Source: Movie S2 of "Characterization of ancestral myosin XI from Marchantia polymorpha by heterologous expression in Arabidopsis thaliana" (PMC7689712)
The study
The authors take the single myosin XI of the liverwort Marchantia polymorpha, a motor protein that uses actin filaments as tracks, and express it in Arabidopsis cells and plants to examine its properties and functions there.

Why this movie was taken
It is part of the search for the motor's possible cargoes. A cultured Arabidopsis cell (line Alex) transiently expresses two proteins: full-length Marchantia myosin XI (short splice form) fused to GFP (green), and the endoplasmic reticulum (ER) marker SP-TagRFP-HDEL (magenta). The text cites this movie for the cortical region of the cell. No drug treatment is mentioned. Three panels, not labelled: left, green; middle, magenta; right, apparently the merge of both. Spinning-disk confocal; images taken every 0.5 s and stated to play at real time. No clock is printed, and the number of file frames may not equal the number of images taken. Scale bar 10 µm.

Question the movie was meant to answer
How do the distribution and any movement of the GFP-myosin signal compare with those of the ER over time?

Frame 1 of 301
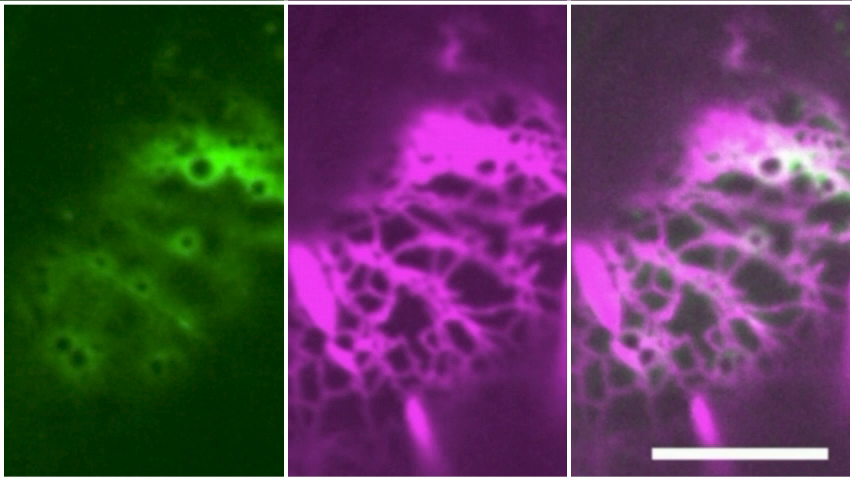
The thin layer of cytoplasm beneath the plasma membrane of this cultured Arabidopsis cell holds a continuous ER, filled here with the lumenal marker SP-TagRFP-HDEL. In plant cells, myosin XI motors walk along actin filaments, binding cargo through their tails; their work drives cytoplasmic streaming, pulls and remodels ER tubules, and moves other organelles. The movie tests whether the Marchantia motor, working among the host's own myosins, follows the ER or associates with something else.

At this moment the ER is a polygonal mesh of tubules joined at junctions, with some small sheet-like patches, merging into a dense mass that probably marks a thicker cytoplasmic region or strand. Three smooth, intensely labelled spindles or rods, the largest about 5 µm long and the smallest about 2 µm, are probably ER bodies, ER-derived compartments typical of Arabidopsis and its relatives.

GFP-myosin forms a diffuse haze, strongest along one part of the dense region, that traces this mesh only faintly: it dips inside most ER polygons, about four in five, but the contrast is low. It is not enriched on the large spindle. Faint tracing could mean some motor on the ER, or simply more cytosol around the tubules. Several round dark areas, about a micrometre across, have brighter GFP rims. They may be organelles carrying motor on their surface, or simply organelles excluding cytosolic GFP-myosin. One frame cannot separate these, nor show movement.

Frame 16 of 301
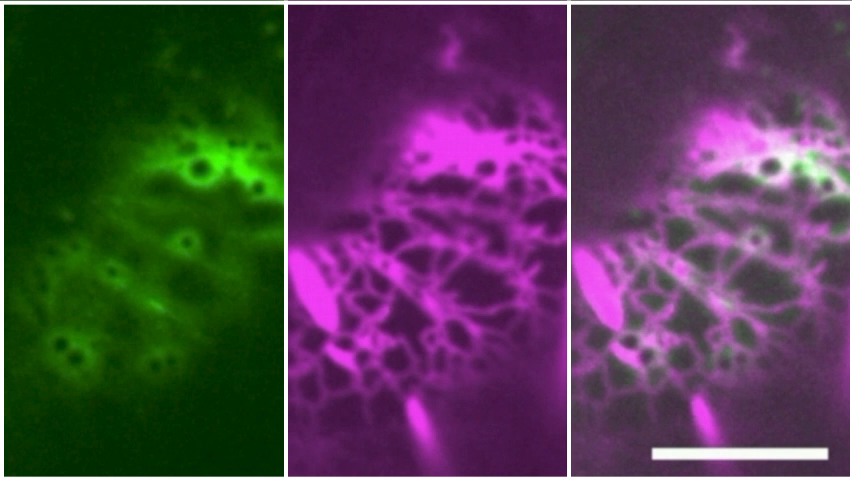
Within a single acquisition step of 0.5 s, the cortical cytoplasm moves along one track while its surroundings stay almost still. A short GFP-myosin streak shifts about 1.8 µm along a faint straight line, and a small GFP-rimmed organelle ahead of it appears to shift about 1.9 µm in the same direction, keeping its distance from the streak. If both matches are right, they travel at roughly 3.6–3.8 µm/s, a plausible speed for myosin-driven streaming along an actin bundle, although actin is not labelled.

The ER responds along the same line: its mesh is rearranged into a straighter strand, with GFP-myosin partly overlapping it. Meanwhile, the larger GFP-rimmed organelles and the presumed ER bodies barely move, and many peripheral ER polygons persist. Local transport is therefore more likely than drift of the whole cell. The motor could be pulling ER or organelles, or cytosolic GFP-myosin could be carried in the stream; one step cannot separate these.

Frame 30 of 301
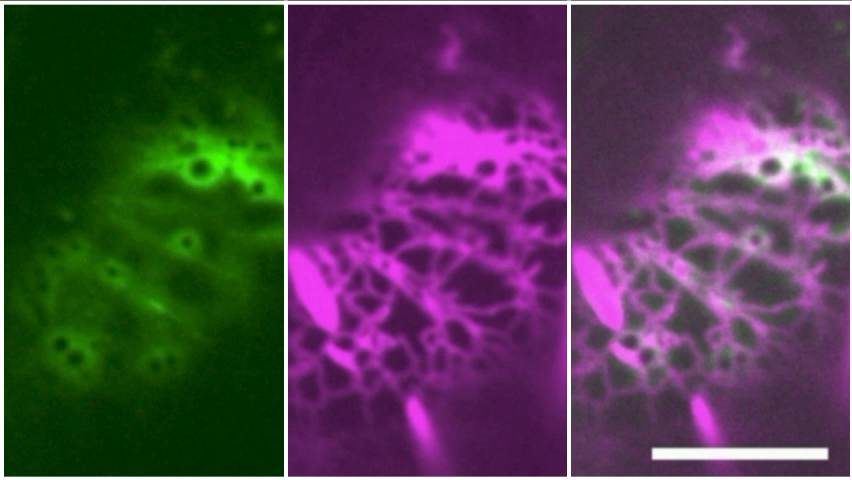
The cell shows no new biological step here: the ER mesh, the GFP-myosin streak and the organelles all keep the same shape and position. This is most likely one acquired image repeated in the file, so the stillness does not mean that the motor paused or that streaming stopped. It also gives no second measurement of the roughly 4 µm/s estimate, which still rests on a single displacement.

The static distribution does add one point. The largest GFP-rimmed organelle, within the dense ER region, also appears as a hole in the ER marker, so it displaces both cytoplasm and ER. Its bright GFP rim could therefore be motor attached to its surface, or GFP-myosin in the cytoplasm packed around it. Seeing whether the rim stays with an organelle as it moves through dimmer cytoplasm would help separate these.

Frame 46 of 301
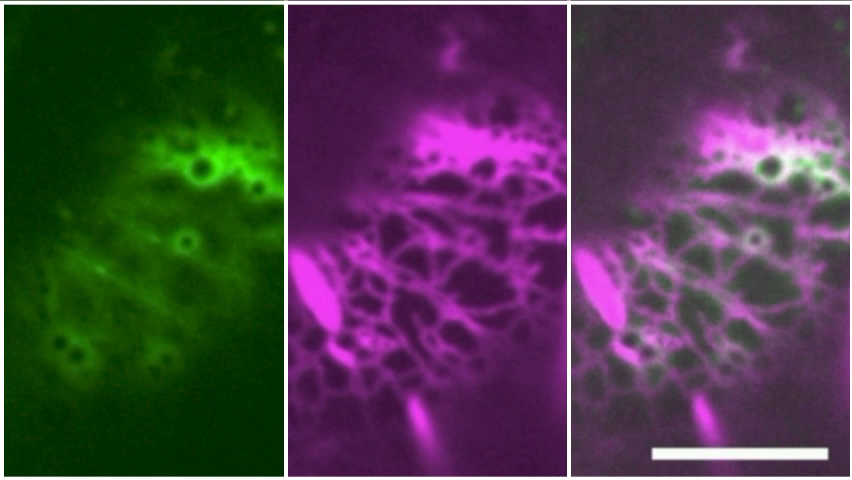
The streaming track keeps working: the GFP-myosin streak, if it is the same one, advances in two steps of about 2 µm each along one line, toward the end of the larger ER body. With 0.5 s per step, this gives roughly 4 µm/s, supporting the earlier estimate and making sustained, directed transport along an actin bundle more likely, although actin remains unlabelled. In tobacco leaf cells, a myosin-receptor compartment moves at about 3 µm/s on average, whereas passively carried organelles average about 1 µm/s (PMC4591342), so this speed fits motor-bearing cargo, though it does not prove it.

The ER does not simply travel with the streak. A straight ER strand partly overlaps it after the first step, then largely loosens into mesh behind it as a polygon opens nearby. Passing motor or cargo may tug on ER tubules, or the host myosins may be remodelling them independently.

The small GFP-rimmed organelle ahead of it can be matched faintly for one more step, about 1.9 µm further on, and is then no longer recognisable, so it probably moved away or left focus. A larger stationary one keeps its rim, but ER signal also surrounds it, so the rim does not prove motor attachment.

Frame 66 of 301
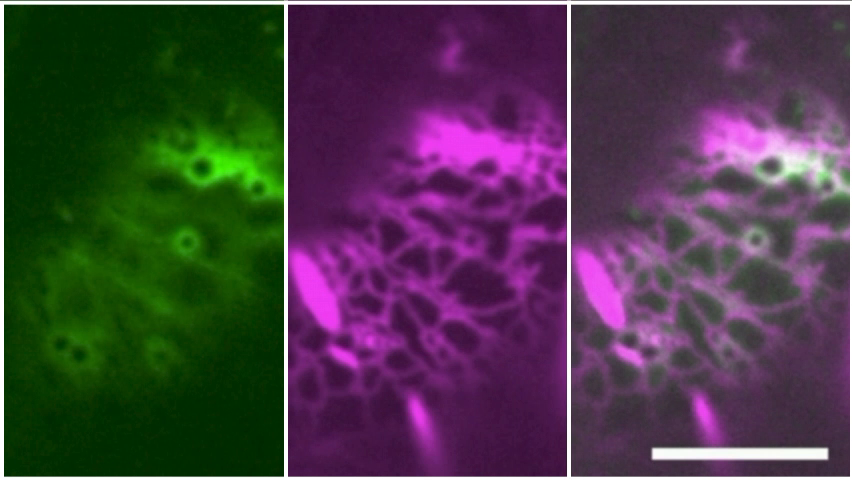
The ER has completed a remodelling step: a tubule that ended freely inside an ER polygon now spans it as a straight strut, dividing it in two. The tip probably grew roughly 1–2 µm within one acquisition step and met the opposite side, though a neighbouring tubule could have swung across instead. In Arabidopsis, myosin XI pulls ER tubules along actin and RHD3 helps fuse tubules where they meet. Contact here is visible, fusion is not.

The GFP-myosin streak that lay close to this polygon has disappeared, having moved on, dispersed or left focus, and no bright GFP-myosin spot marks the new junction. The Marchantia motor therefore has no demonstrated role; host myosins could have done the pulling.

The straighter ER strand beneath the dense region has also loosened into smaller mesh. The large ER body and GFP-rimmed organelles barely moved, so remodelling is local and ER tubules can rearrange around nearly stationary organelles.

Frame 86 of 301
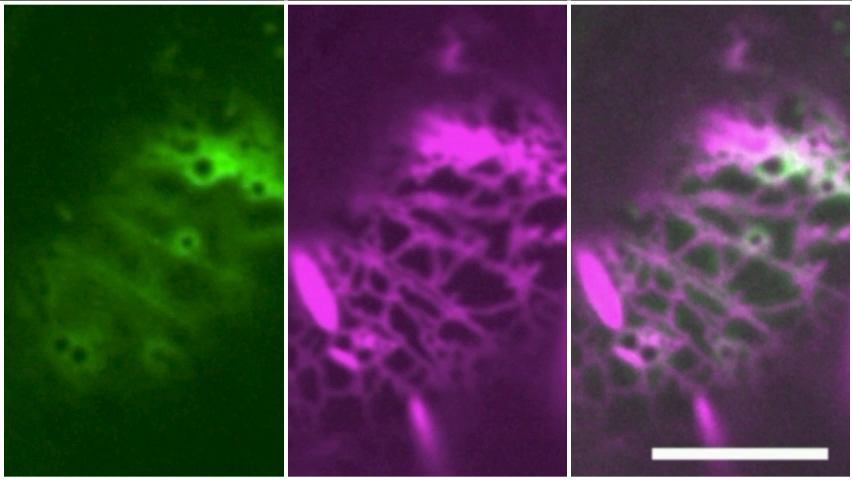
The cortical ER keeps remodelling locally: within a single 0.5 s step, tubules in the middle of the mesh straighten into a diagonal strand, and the polygons beside it become narrower and elongated along the same axis. Faint GFP-myosin lines run roughly parallel to this strand and partly overlap it, so both may follow a common actin bundle, with motors pulling the tubules taut. Elsewhere GFP-myosin still follows the mesh only faintly, and a thin lane of cytoplasm beside the bundle could give the same lines.

Around the isolated central organelle, the ER loop is less distinct, yet its GFP rim persists at nearly the same brightness. This slightly favours motor on or near the organelle surface over a rim that simply follows the ER, but does not exclude surrounding cytosol. The organelle pair beside the small ER body barely moves while the adjacent ER gathers into brighter patches, another sign that tubules rearrange around nearly stationary organelles.

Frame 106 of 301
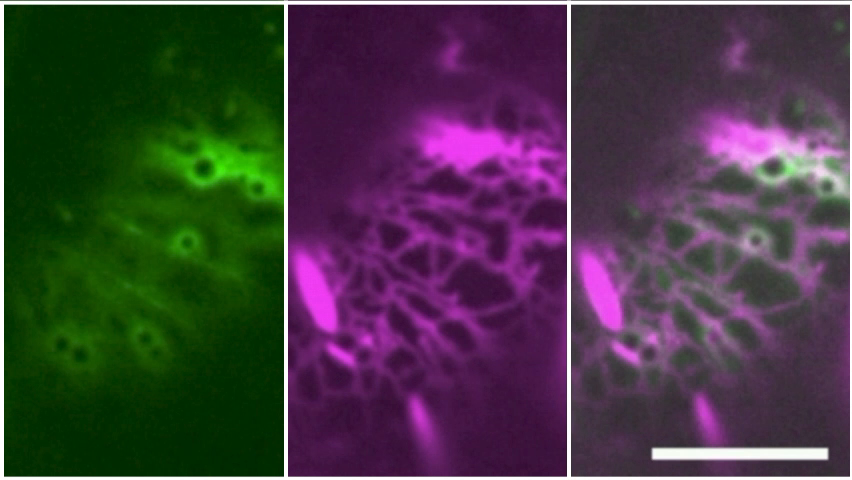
The cortical ER keeps reshaping around organelles that largely stay put. Below the middle of the mesh, where a pair of GFP-rimmed organelles was faintly visible at the start, the GFP-myosin arc of the previous frame resolves again into a pair, which probably rotated or moved back into the focal plane and shifts by only about half a micrometre. An ER loop briefly encircles one of them, then opens within a single 0.5 s step, yet the GFP rims remain. The isolated central organelle, by contrast, regains an ER loop. Rim and ER wrapping can therefore change independently. This favours motor on the organelle surface or in a thin cytosolic shell over motor on the wrapping ER.

A short GFP-myosin streak newly appears beside the central organelle, and another line sharpens below it. Both lie roughly along the diagonal ER strands, suggesting motor or cargo on shared actin bundles, although actin is not labelled. The strut that divided an ER polygon persists, so its contact is at least lasting and may have fused. The bright ER patches beside the small ER body disperse.

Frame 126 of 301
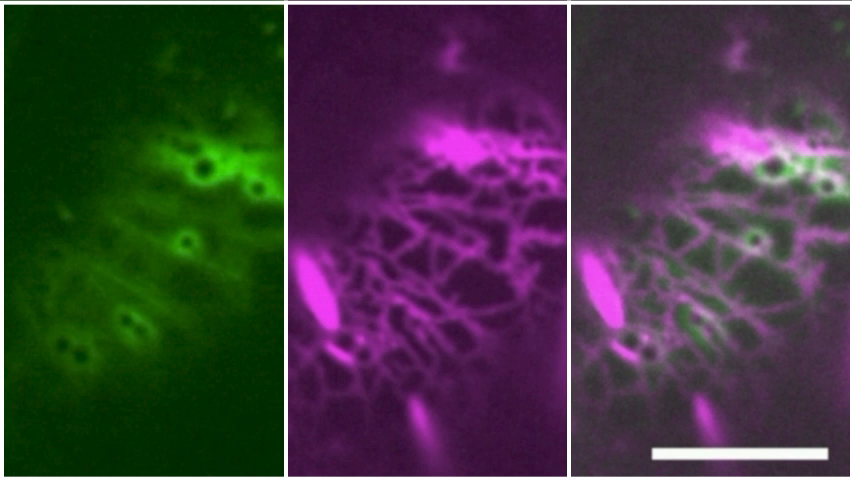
A GFP-rimmed organelle pair, after shifting only slightly before, appears to move about 1.6 µm in a single acquisition step along the general direction of the nearby diagonal ER strands. At 0.5 s per step that averages roughly 3 µm/s, fast enough to suggest motor-driven movement along an actin bundle, either by myosin on the pair itself or by surrounding flow. Assuming it is the same pair, its GFP-myosin rim travels with it, even brightening and lengthening. This strengthens the case for motor on the organelle surface, although a moving shell of cytosol could look the same.

The adjacent ER is drawn into narrow parallel strands flanking the pair, and part of the GFP signal fills the ER-poor gap between them rather than coinciding with the tubules. The motor is therefore not simply following the ER here. The streak beside the central organelle weakens, while that organelle and the pair beside the small ER body barely move: GFP-myosin around an organelle does not guarantee transport.

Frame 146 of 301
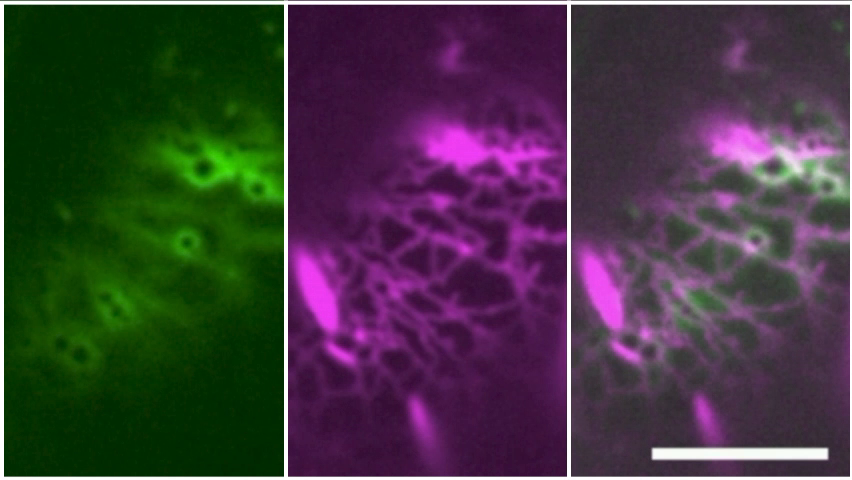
The organelle pair makes another abrupt jump, about 1.7 µm in the same direction, so transport continues beyond a single displacement. At one 0.5 s acquisition step, it averages roughly 3.5 µm/s, in the range expected for myosin-driven movement or streaming along actin. Both GFP rims arrive with the pair and stay at least as bright, which again favours motor on or close to the organelles. However, GFP-myosin also fills the ER-poor gap beside them, so some of the signal is probably cytosolic.

The ER does not keep pace as a unit: the narrow parallel strands that flanked the pair relax into irregular mesh once it leaves, as if the tension or squeezing had been local and brief. Elsewhere, a small ER patch thickens at a junction below the dense region, and the loop at the central organelle gains a bright spot on one side. That organelle neither moves nor loses its rim, so its GFP-myosin pattern stays independent of nearby ER remodelling.

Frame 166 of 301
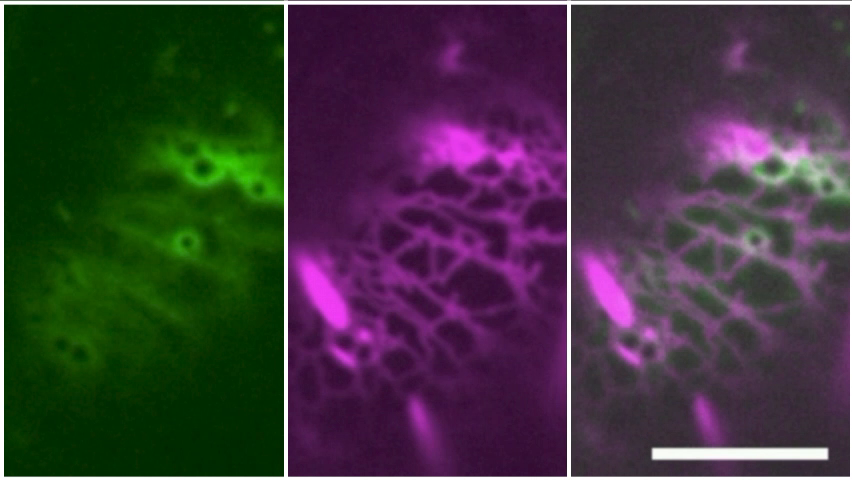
The organelle pair continues toward the large ER body. It moves roughly another 1.5 µm in the first 0.5 s step, about 3 µm/s, and turns as it goes. Its GFP-myosin rims weaken a little, then by the next step the pair is no longer recognisable, leaving only a faint trace ahead of its last position. It probably moved away or out of focus. Dispersal of motor from its surface is possible, but the organelles' dark centres vanish too, so loss of motor alone is unlikely.

The ER does not follow the pair out. Where it passed, the tubules settle into clearer, elongated polygons, and the small patch below the dense region spreads into tubules. Beside the dense region, the straight strand breaks up into fine mesh although GFP-myosin remains strong there, so high motor signal does not predict a taut ER strand.

The central organelle again shows an ER loop around a steady GFP rim. The pair beside the small ER body also stays put, so transport remains selective.

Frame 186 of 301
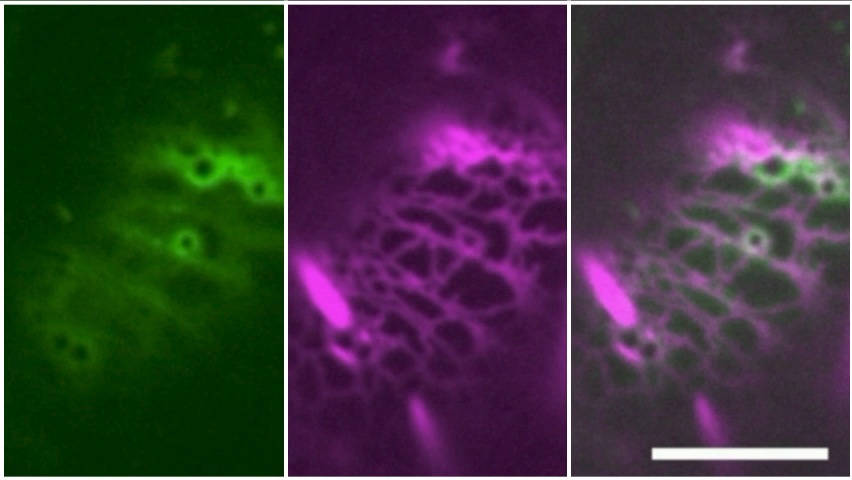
The cortical ER loosens and rearranges by small local adjustments, now without any recognisable long-range organelle movement. The change comes in one abrupt 0.5 s step. The dense ER mass looks more open and mesh-like, but its marker has been fading out of display saturation, so this need not be real spreading into tubules. A spiky junction below the largest polygon smooths out, as expected if a short side tubule retracts or merges, while the strut seen earlier persists, supporting a stable contact.

GFP-myosin only partly mirrors these changes. The faint diagonal line near the parallel ER strands weakens by about a fifth although those strands remain, so motor signal and strand alignment are not tightly coupled from step to step. Small GFP spots newly appear beside the central organelle; they could be cargo-bound motor, but one step shows no travel. That organelle keeps its GFP rim and ER loop while a neighbouring polygon widens, again separating its motor-rich surroundings from ER remodelling.

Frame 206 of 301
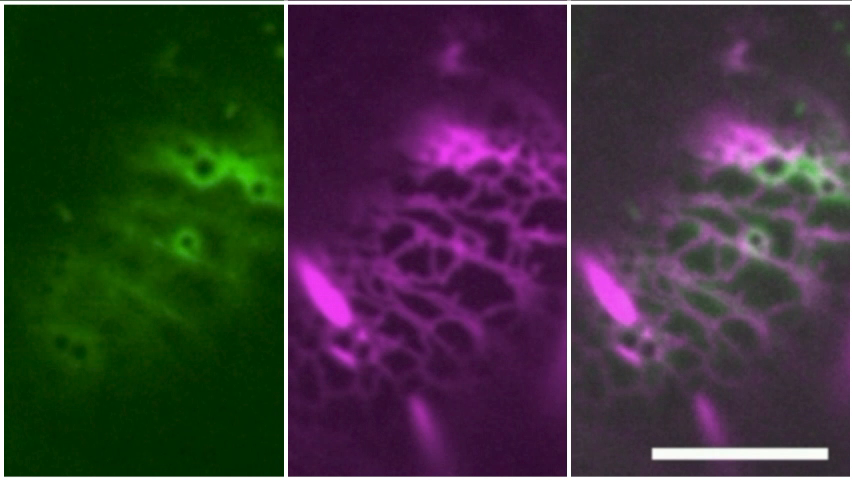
The cortical ER is drawn straighter along the same diagonal axis as before, in one abrupt 0.5 s step. Tubules between the large ER body and the largest polygon line up into long strands, and the faint GFP-myosin line roughly parallel to them brightens again, partly overlapping. Its recovery on this axis supports a lasting track, probably an actin bundle used more at some times than others, though a lane of cytoplasm could look similar.

At the central organelle, the small GFP spots give way to a short streak beside the rim, while the adjacent ER junction brightens. Motor may be pulling tubules there, but membrane simply gathering at the junction is equally possible. The organelle itself stays put.

A short ER spur again projects into the largest polygon from its lower border, where similar stubs were visible before; it may be a growing tubule, but has no visible GFP-myosin tip. Near the dense region, tubules form smaller meshes, while the strong GFP-myosin signal and rims there change little, so ER remodelling and motor distribution remain only partly linked.

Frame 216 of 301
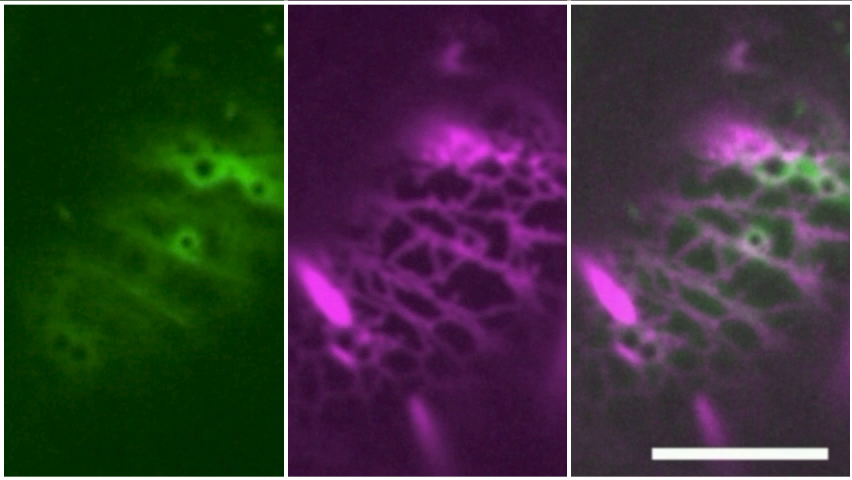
The transport tracks beside the central organelle become more prominent. In one abrupt 0.5 s step, GFP-myosin sharpens into roughly parallel lines: one extends from the rim of the central organelle along the upper edge of the largest ER polygon and gains about a fifth in contrast, while another still follows the strands toward the large ER body with little change in strength. Persistent signal on this axis strengthens the case for lasting actin bundles, although actin remains unlabelled.

ER tubules respond along the same axis: the lower strands bound longer, narrower polygons, while a brighter, ragged ER patch forms near the far end of the first GFP line. Motor may have drawn membrane toward that junction, but no travelling spot is resolved, and flow along the lane or a small sheet forming there could look similar.

The overlap is strongest on these tracks; other tubules show only a faint GFP outline. The central organelle stays put with a GFP rim brighter on one side, perhaps because it is tethered or the track merely passes beside it.

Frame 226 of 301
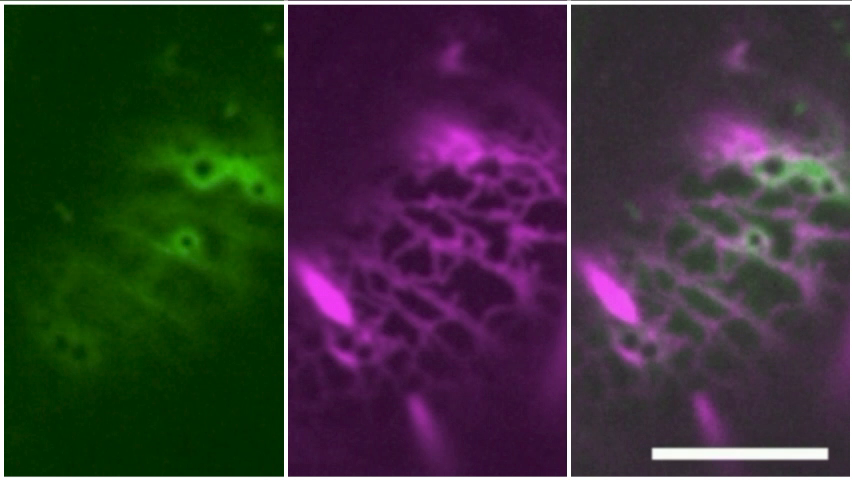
The alignment along the diagonal tracks loosens. In one abrupt 0.5 s step, the lower GFP-myosin line loses about a fifth of its contrast and the one on the upper edge of the largest polygon weakens slightly, without disappearing. Some motor or motor-rich cytoplasm has probably moved on or dispersed; the track itself could remain unseen, since actin is unlabelled.

The ER relaxes only partly. The lower strands keep their diagonal direction but separate into less regular mesh, and the ragged patch at the far end of the upper line changes shape. The spur in the largest polygon persists, and the polygon's lower border bows outward. Beside the dense region, by contrast, small meshes give way to a longer, arching tubule while the strong GFP-myosin signal there changes little.

The central organelle stays in place with an almost unchanged GFP rim. At the junction on its other side, ER brightens and GFP-myosin thickens together, as if motor and membrane gathered there, although a local increase in cytoplasm would raise both. Motor and ER thus change together at one junction while they part elsewhere.

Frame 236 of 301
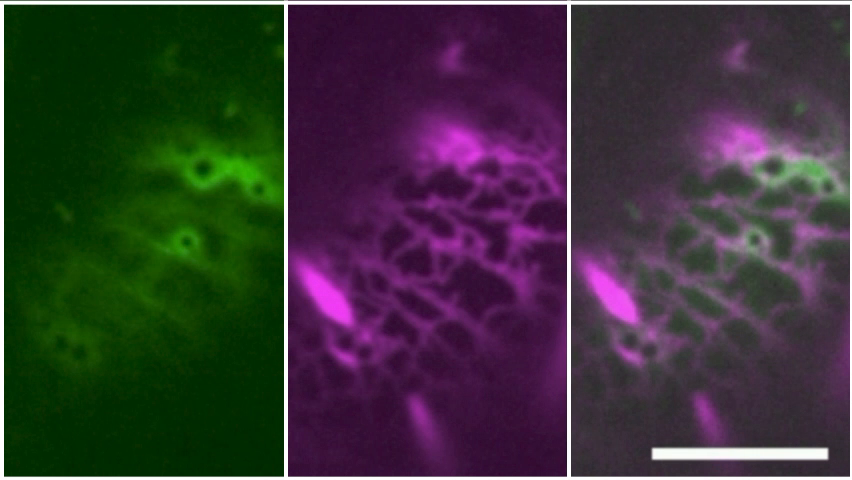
The cell shows no new step in this interval: the ER mesh, GFP-myosin haze and organelles all keep the same shape and position. This is most likely one acquired image repeated in the file, so it does not show that the motor paused or the ER came to rest.

The static pattern adds one comparison. The central organelle has a bright GFP-myosin rim although the cytoplasm around it is fairly dim, whereas the pair beside the small ER body shows only faint rims around dark centres. The central organelle may therefore carry more motor on or near its surface, while the pair may mainly exclude cytosolic GFP-myosin; different depths or cytoplasmic thickness could also explain this.

The short ER stub projecting into the largest polygon from its lower border is still without a visible partner.

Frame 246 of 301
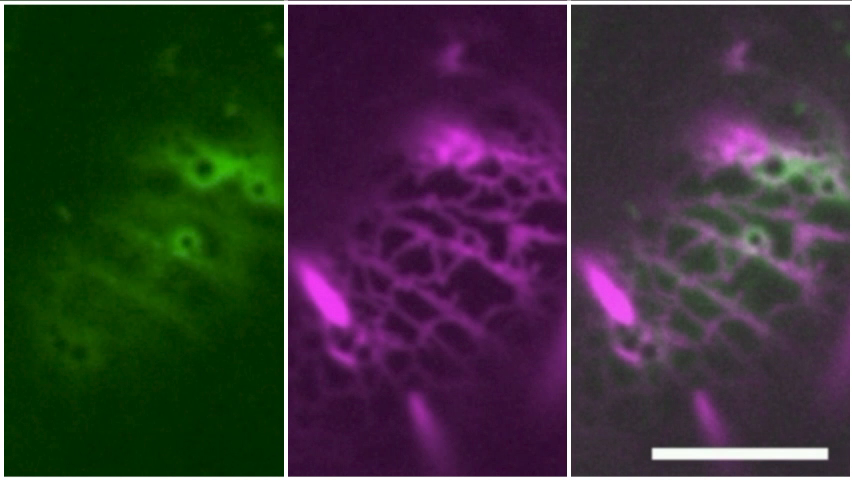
The cortical ER is drawn taut again along the diagonal axis, in one abrupt 0.5 s step. The upper edge of the largest polygon straightens, the lower strands lengthen, and the end of the faint GFP-myosin line nearer the large ER body brightens roughly parallel to them. Its strength varies here without the line ever quite vanishing, which supports a lasting track, probably actin, used unevenly by motor or motor-rich cytoplasm.

At the far end of the upper track, diffuse ER gathers into a wedge drawn out into a strand. Tension may be pulling membrane there, but no GFP-myosin spot marks its tip, so host myosins remain equally possible.

Beside the dense region, the arching tubule gives way to small mesh, and ER now appears to encircle the smaller GFP-rimmed organelle while nearby GFP-myosin dims slightly. At the central organelle, which keeps its rim and position, the junction beside it loses both ER brightness and some GFP-myosin. ER and motor signal rise and fall together at that junction, but ER wrapping and the rim vary separately.

